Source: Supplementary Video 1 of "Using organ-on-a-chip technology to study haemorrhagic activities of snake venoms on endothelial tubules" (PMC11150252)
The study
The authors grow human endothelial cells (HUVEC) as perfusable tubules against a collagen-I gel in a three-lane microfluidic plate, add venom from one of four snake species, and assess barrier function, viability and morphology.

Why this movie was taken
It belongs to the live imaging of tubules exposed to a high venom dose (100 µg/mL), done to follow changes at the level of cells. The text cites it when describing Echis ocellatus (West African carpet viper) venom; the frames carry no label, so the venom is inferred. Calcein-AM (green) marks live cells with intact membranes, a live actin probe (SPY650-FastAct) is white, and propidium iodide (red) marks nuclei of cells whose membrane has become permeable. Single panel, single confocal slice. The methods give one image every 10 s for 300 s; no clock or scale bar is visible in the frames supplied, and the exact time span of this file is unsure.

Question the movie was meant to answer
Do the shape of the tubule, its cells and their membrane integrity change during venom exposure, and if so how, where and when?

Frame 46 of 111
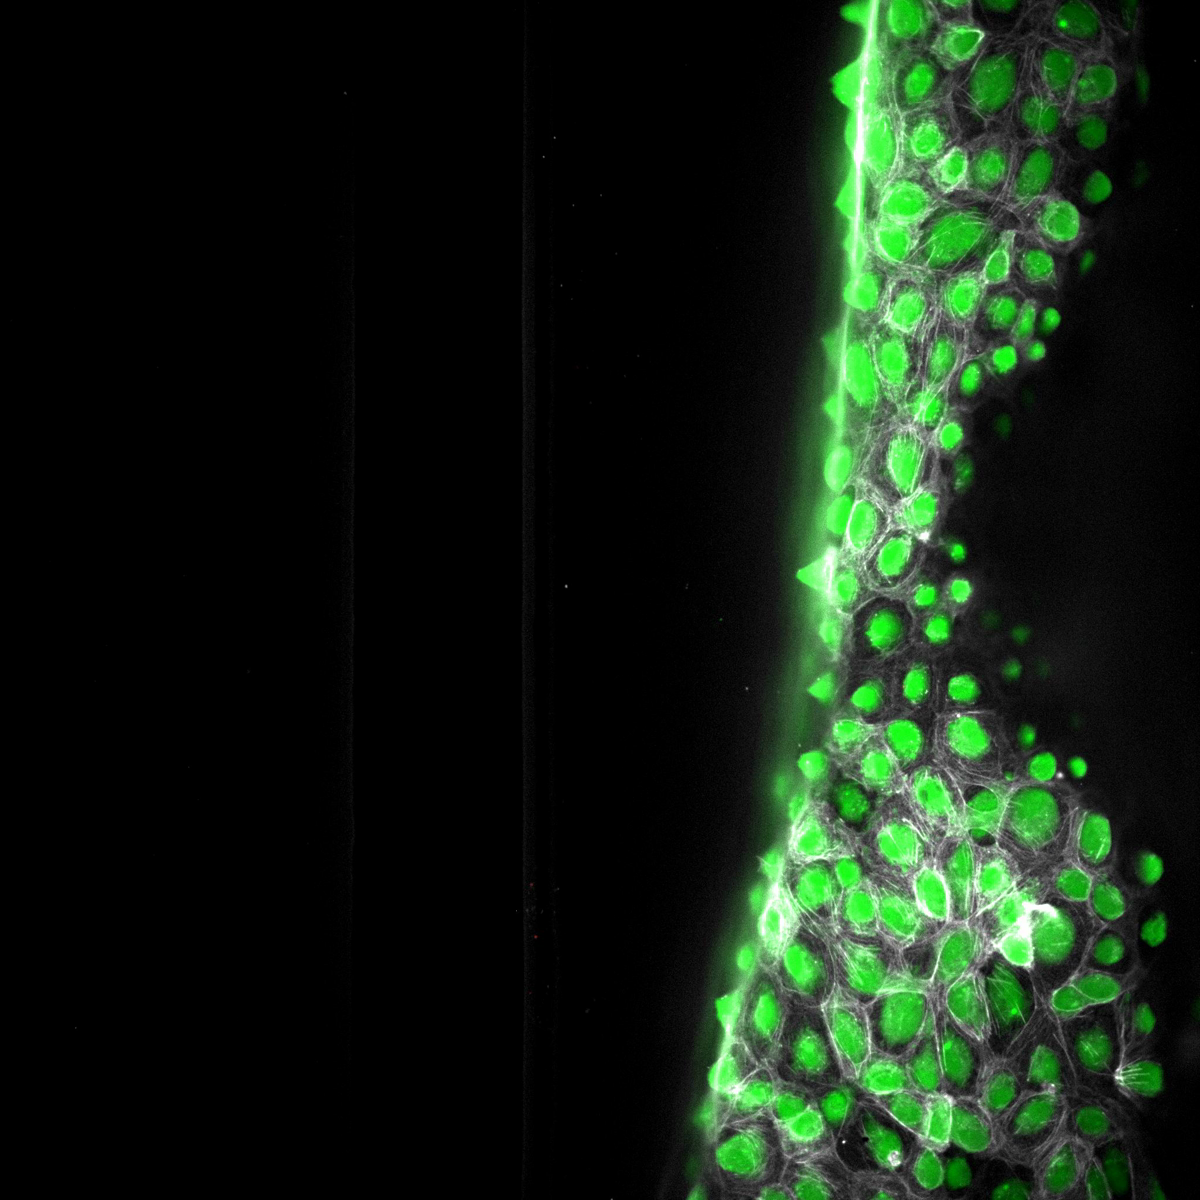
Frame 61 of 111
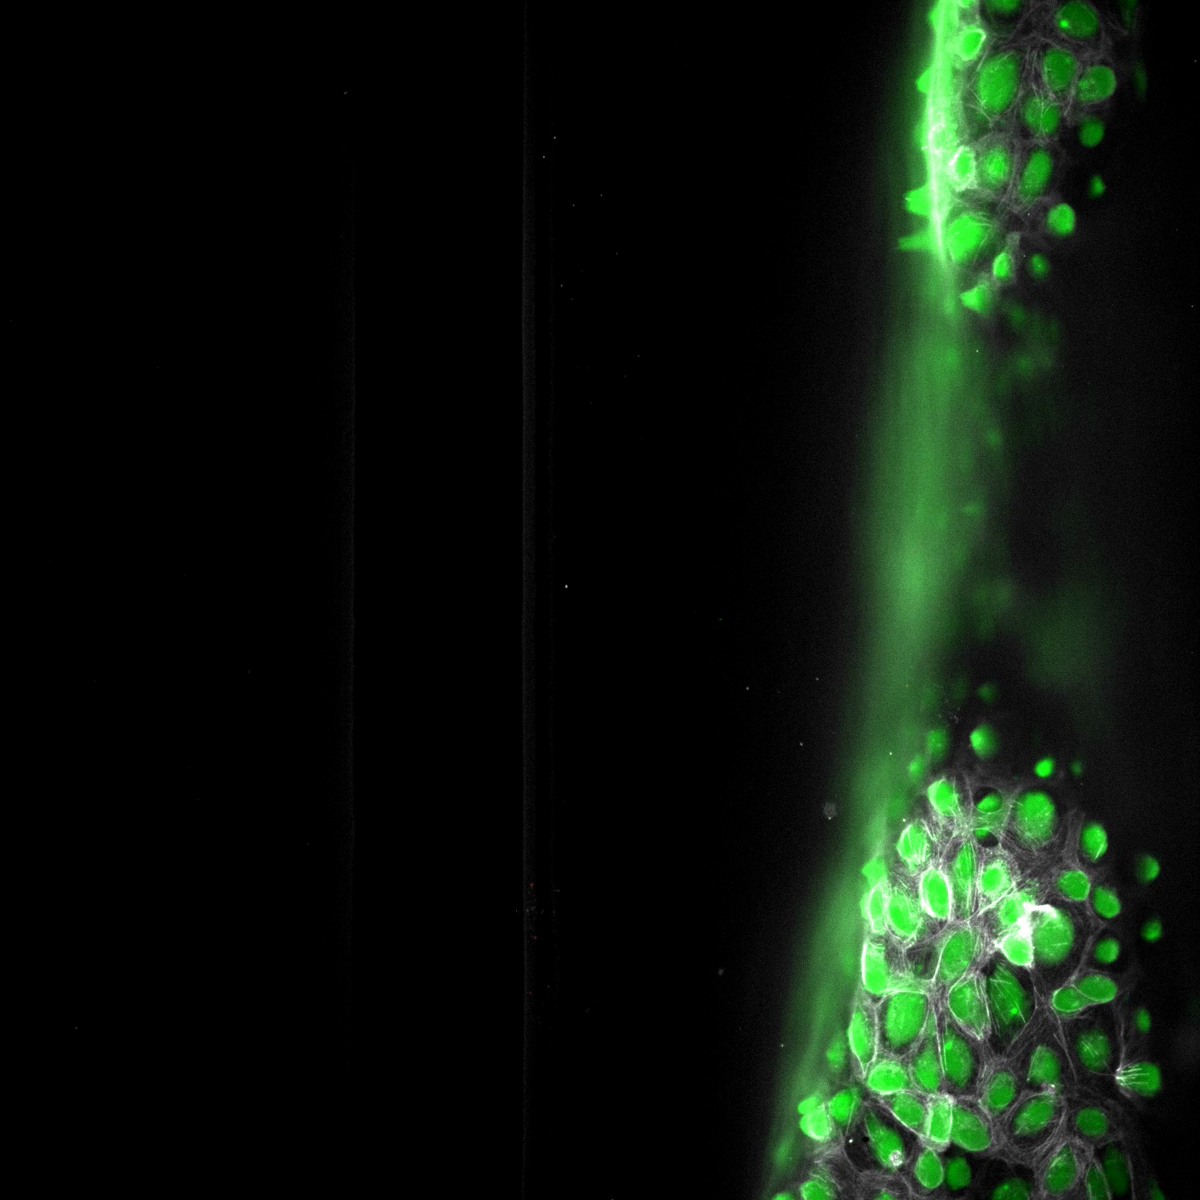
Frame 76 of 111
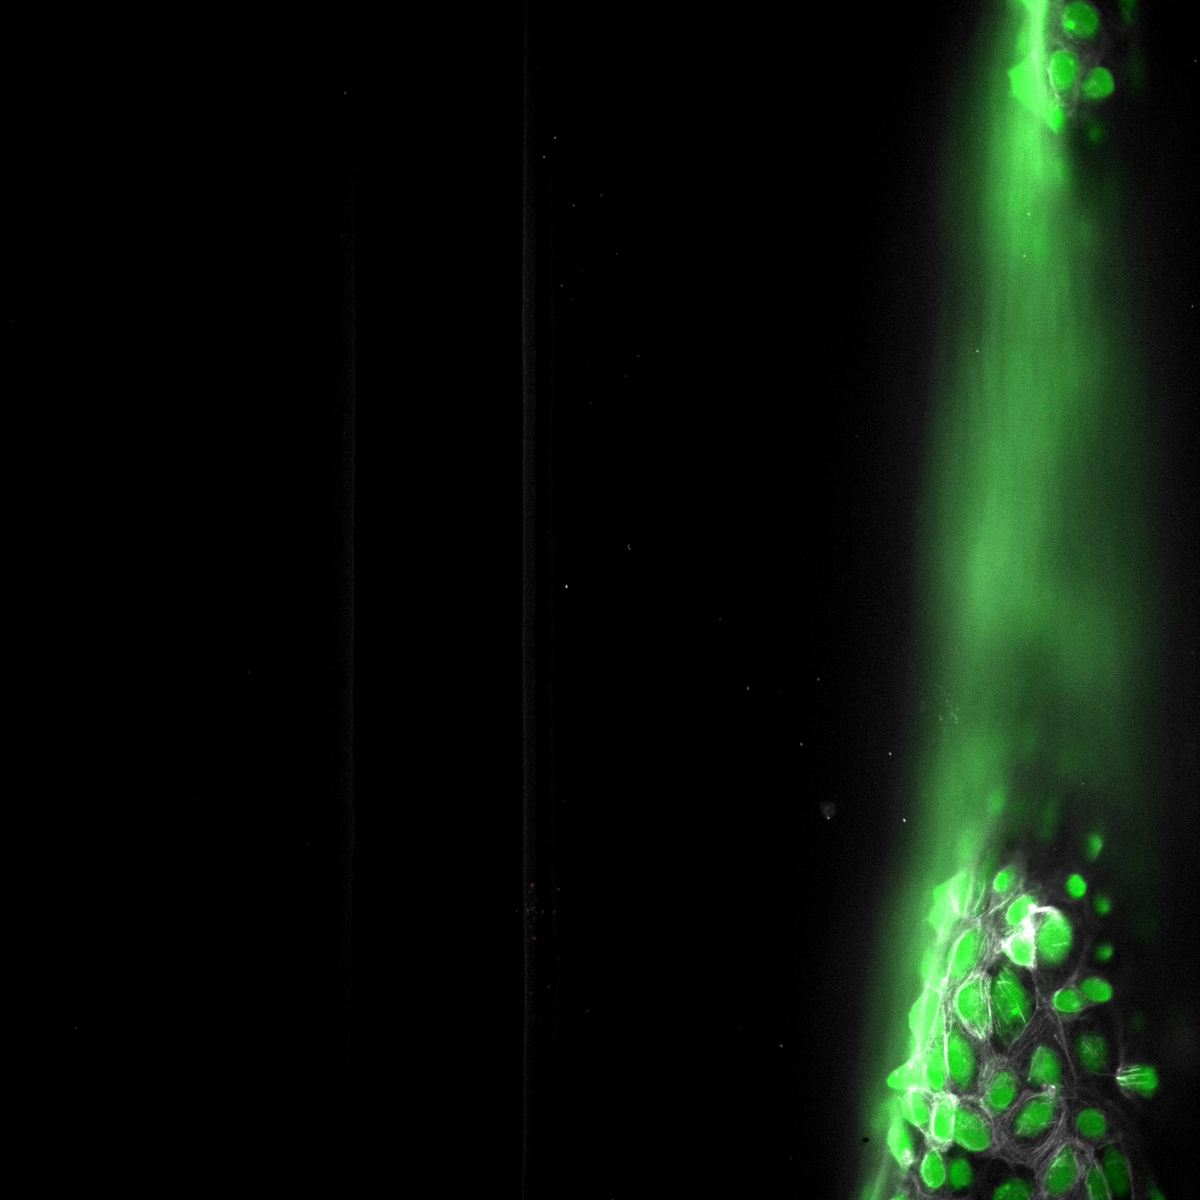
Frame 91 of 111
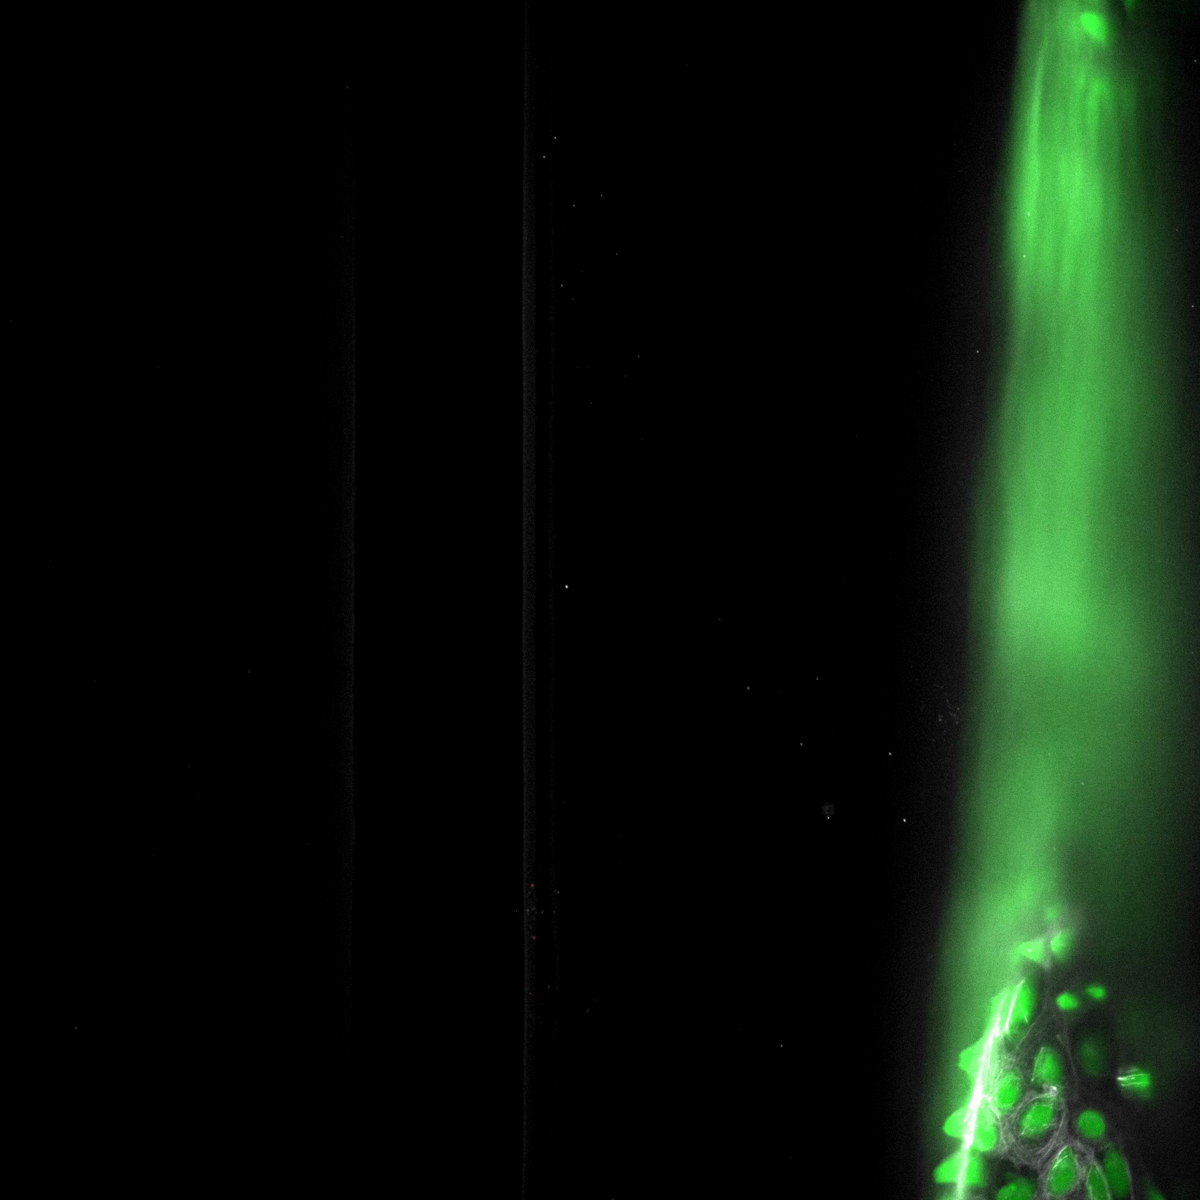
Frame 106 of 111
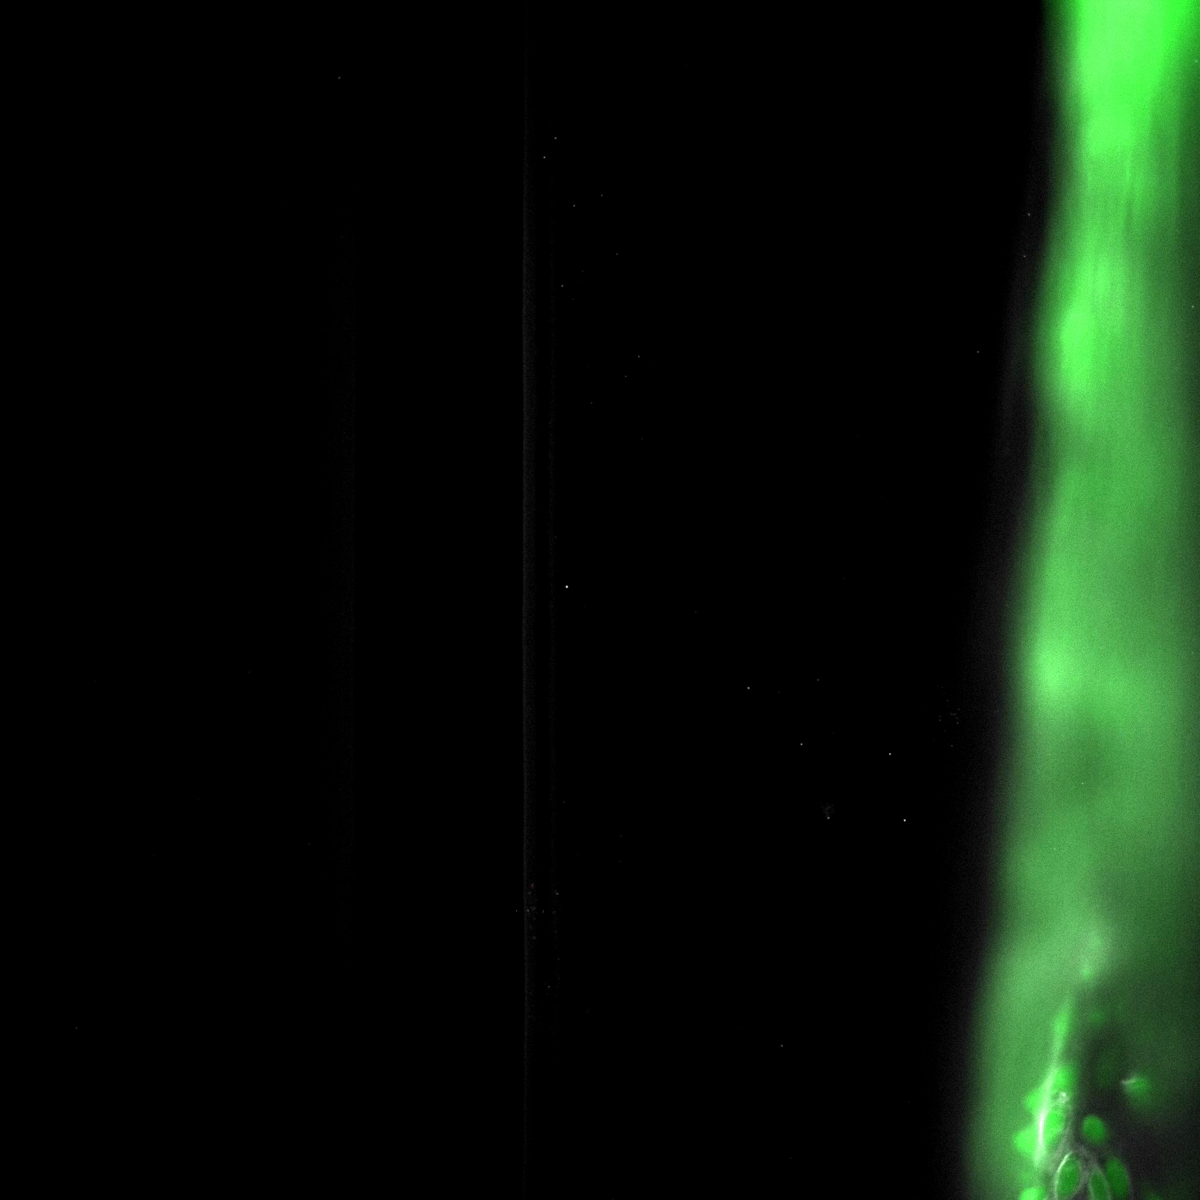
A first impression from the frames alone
Cell bodies appear to bulge toward the matrix side as the wall detaches, which the simple 'wall falls into the lumen' picture does not predict. Seen: waist cells lose their thin actin margins first, then persist as calcein caps of shrinking area. At the left rim, peaked calcein bodies sit outside the straight actin line, on the vacated side. Established: adherent endothelial cells usually have a flat basal face and bulge into the lumen. A flat-based sheet lifting toward the lumen should lose margins and bodies from a slice at nearly the same moment, whereas shrinking caps suggest the slice passes through the tip of a dome that trails the motion. Inference: either detached cells round up on their basal side while junctional or apical actin stays taut, or this wall moves outward rather than inward. The notes took the caps as simple lift-off and did not address this conflict. Thicker, brighter bodies could also outlast thin margins through blur alone.

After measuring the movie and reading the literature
Peeling vessel cells may bulge toward the wall
As viper venom peels a lab-grown human vessel lining off its chip, most of the living cells that could be measured at one edge lost their thin margins first and their thick middles last, as if bulging toward the surface they leave.

The deciding test, a side view of the departing cells, cannot be run: this is one slice through one tubule, with no pre-venom image and no second movie. What follows about shape in depth is inference.

Endothelial cells normally sit on a flat base and bulge into the lumen. If such cells rise from the plate, a fixed slice should lose margins and centres almost together. The first reader saw margins vanish first and bodies persist as shrinking caps.

That is seen at the right border. Among unclipped fading cells, 14 of 19 lost at least 30% of their area while their own peak stayed near its start; none of 8 control windows did. The result holds at a lower threshold (10 of 12) and weakens at a higher one (15 of 25, with 3 of 12 controls falling too). Five of 19 did not shrink. Cell centres outlasted nearby actin in 13 of 16 unclipped cells, by about 26 s. Closing in from all four sides holds for 11 of 19 cells once selection is removed, so a tilted sheet being cut by a front may explain some of the rest. At the waist, which the first reader stressed, caps are visible but mostly clipped, and none of the few cells measured left of x=1000 shrank. I make no claim there.

A slice model favours cells convex toward the slice over a flat base moving away. Which side that is depends on direction. Thirteen specks were uncovered as the sheet left, 10 staying within a pixel, in sharp focus, and the plate lies behind this wall. The sheet therefore most likely leaves toward the lumen, and the convex side would be the basal one. The reader's alternative, outward motion, is unlikely.

At the left rim, 21 tracked peaks point to the vacated side. Their tips lag the rim (7 against 9 px per image) but slip, so they may be weakening attachments rather than anchors. Rounding, a last adhesion under the centre, or luminal tension could each produce the basal shape; none was tested.

All source figures and the supplement were viewed. Fig. 6 shows this tubule, and the paper reports delamination with intact membranes, but not cell shape or order of loss. The nearest known work is rounding with slipping adhesions in single HeLa cells. What remains new is modest: a margin-first sequence in a joined endothelial sheet. Fast z-stacks with an apical marker would decide it.

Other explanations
1. BLUR OR CLIPPING OF A FLAT-BASED SHEET, 0.15. For: heavy clipping (11.6% of pixels in frame 1); a clipped flat sheet also loses fixed-threshold area in the model; area stops falling in the last 1-3 images; non-shrinking cells fit it. Against: unclipped cells shrink at a steady peak in 14 of 19, where this rival predicts growth.

2. TILTED FLAT SHEET CUT BY A MOVING FRONT, 0.15. For: a front does sweep the waist; 8 of 19 cells did not close in from all four sides. Against: 11 of 19 did, and unclipped margins go before centres on average, though that ring was not split into the side facing the front.

3. OUTWARD MOTION of normal lumen-side domes, 0.05. For: it gives the same cap sequence. Against: the plate backs the wall, still specks lie in the plane left behind, and the tube narrows here and in Fig. 3.

4. LOCAL GEOMETRY of the right border (curved corner, earlier lift), about 0.05 alone, and may add to the others. Untested.

Causes under basal convexity, not separable here: rounding with slipping adhesion; tethering (left-rim tips lag but slip; a few left-pointing waist tips; but edge sharpness shows no left bias); tension on the luminal side.

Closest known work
NEAREST: PMC10165398 (opened by keyword). HeLa cells in Accutase: partial adhesion loss triggers actomyosin rounding, with retraction fibres and slipping adhesions. Same: shape change during loss of adhesion, slipping tips. Differs: single cells on a dish. What is left as new: a live, margin-before-centre sequence in an endothelial sheet still joined together and peeling under venom, counted in 14 of 19 cells of one tubule.

PMC6398478 (opened by keyword). MDCK tubes in alginate detach inward by contraction; actin and phospho-myosin move to the basal side of detached layers; cells extrude basally. Differs: epithelium, days, no protease; no basal doming during peeling in the passages read.

PMC4848620 (opened by keyword). Review: venom metalloproteinases detach cultured endothelium that stays viable for hours. No shape sequence in the passages read.

PMC11150252 (source): delamination only. Other hits seen only as openings.

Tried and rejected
Cap areas from clipped cells at a fixed threshold: rejected, as clipping alone shrinks them. Order of loss with clipped cells pooled (19 of 23 and 21 of 23): replaced by unclipped cells only. All-sided shrinkage in a selected set (11 of 13): replaced by the unselected 11 of 19. Rim peaks as fixed tethers: one looked still by eye but tracking shows the tips moving. Trailing-tip asymmetry: no left bias (0.11 left, 0.14-0.16 right). First speck detector failed (noise zero); replaced, where 3 of 13 specks are weak or shift. Cell death: red-excess pixels fall from 541 to near 0, so no wave of PI entry is seen in the slice.

